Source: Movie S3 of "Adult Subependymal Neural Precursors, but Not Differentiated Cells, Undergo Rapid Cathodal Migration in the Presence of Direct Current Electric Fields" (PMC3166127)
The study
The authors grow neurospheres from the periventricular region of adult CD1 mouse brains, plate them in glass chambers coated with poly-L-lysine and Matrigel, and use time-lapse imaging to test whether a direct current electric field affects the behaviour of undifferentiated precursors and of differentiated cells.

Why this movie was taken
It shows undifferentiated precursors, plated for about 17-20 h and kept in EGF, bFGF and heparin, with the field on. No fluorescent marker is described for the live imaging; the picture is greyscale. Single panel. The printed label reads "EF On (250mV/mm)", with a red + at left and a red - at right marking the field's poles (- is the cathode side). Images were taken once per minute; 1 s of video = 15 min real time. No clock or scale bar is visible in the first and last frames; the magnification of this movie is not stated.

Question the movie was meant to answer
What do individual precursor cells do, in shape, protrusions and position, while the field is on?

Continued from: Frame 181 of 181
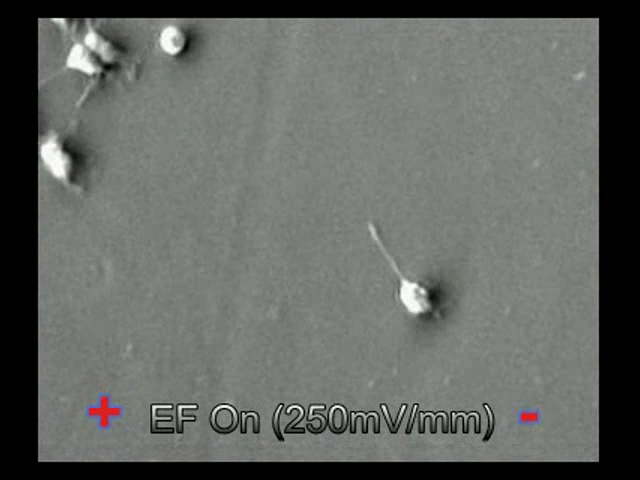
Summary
The crawling precursor moves by cycles of protrusion, adhesion to Matrigel, contraction and rear release; actin, integrins and myosin are inferred from its behaviour. The record lasts about 90 min and holds 61 distinct images about 1.5 min apart, the other frames being repeats. The cell first probes on several sides, has moved by frame 22 (about 10 min), and runs nearly straight toward the cathode by frame 40 (about 20 min). Competing side anchors divert it mostly across the field around frames 66-82 (about 33-41 min) and nearly stop it by frame 114 (about 57 min), when it stretches across the field. It breaks free by frames 126-136 and continues diagonally, ending with a long, anchored tether. Its net path is roughly eight cell diameters cathodal and four to five across the field after allowing for substrate drift. The rounded precursor shows no clear process and gains a little under one diameter cathodally. Other cells enter from the anode side after about frame 60 and edge cathodally unevenly; the wide-view companion movie of the same field shows that they come from a chain of cells trailing from a neurosphere colony.

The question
The movie answers this partly. One precursor clearly crawls, with a large net cathodal displacement (frames 1, 52, 100, 144 and 181). Its soma switches between rounded, angular and spindle shapes as anchors form and fail. Its processes are not confined to the cathode side: many point across the field or trail anodally (frames 52, 100 and 144), and some become stretched tethers (frame 181). The rounded precursor barely moves, so the response is not uniform. This movie alone cannot show that the field caused the direction, but companion movies support it for populations: a colony in the field shifts steadily cathodally while its coating stays put, a colony without a field keeps its centre, and another reverses after the poles are swapped. A sister study also reports slow, undirected movement without stimulation (0.20 µm/min [PMC4413998]). The crawler itself is a weaker case. In the wide-view movie it later moves more across than along the field while the field is still on, and after switch-off it still drifts about 1.5 diameters toward the former cathode in about 43 min. Its single track is therefore not proof of steering.

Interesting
First, the direction of the strongest protrusion often fails to predict the net path (frames 82 and 100). The field may bias which adhesions win, rather than where protrusions form. Confidence is moderate, from one cell. Imaging actin, PI3K activity and paxillin during field reversal would test this.

Second, rear tethers stay fixed, stretch, then release or slip, often with a large step (frames 40, 82 and 144), yet the soma can also advance while a tether holds (frames 168-178), and a recoiled tether can regain its grip (frames 82-88). Adhesion turnover may set speed, together with forward grip. Confidence is fairly high for the pattern and low for the molecules. Traction-force imaging, laser cutting of tethers and myosin inhibition could separate these roles.

Third, the rounded precursor stays nearly stationary in the same field. It may be poorly adherent, preparing to divide, unhealthy or a different precursor type; the cause is unknown. Viability, cell-cycle, integrin and lineage markers, matched to tracks of many cells, would distinguish these.

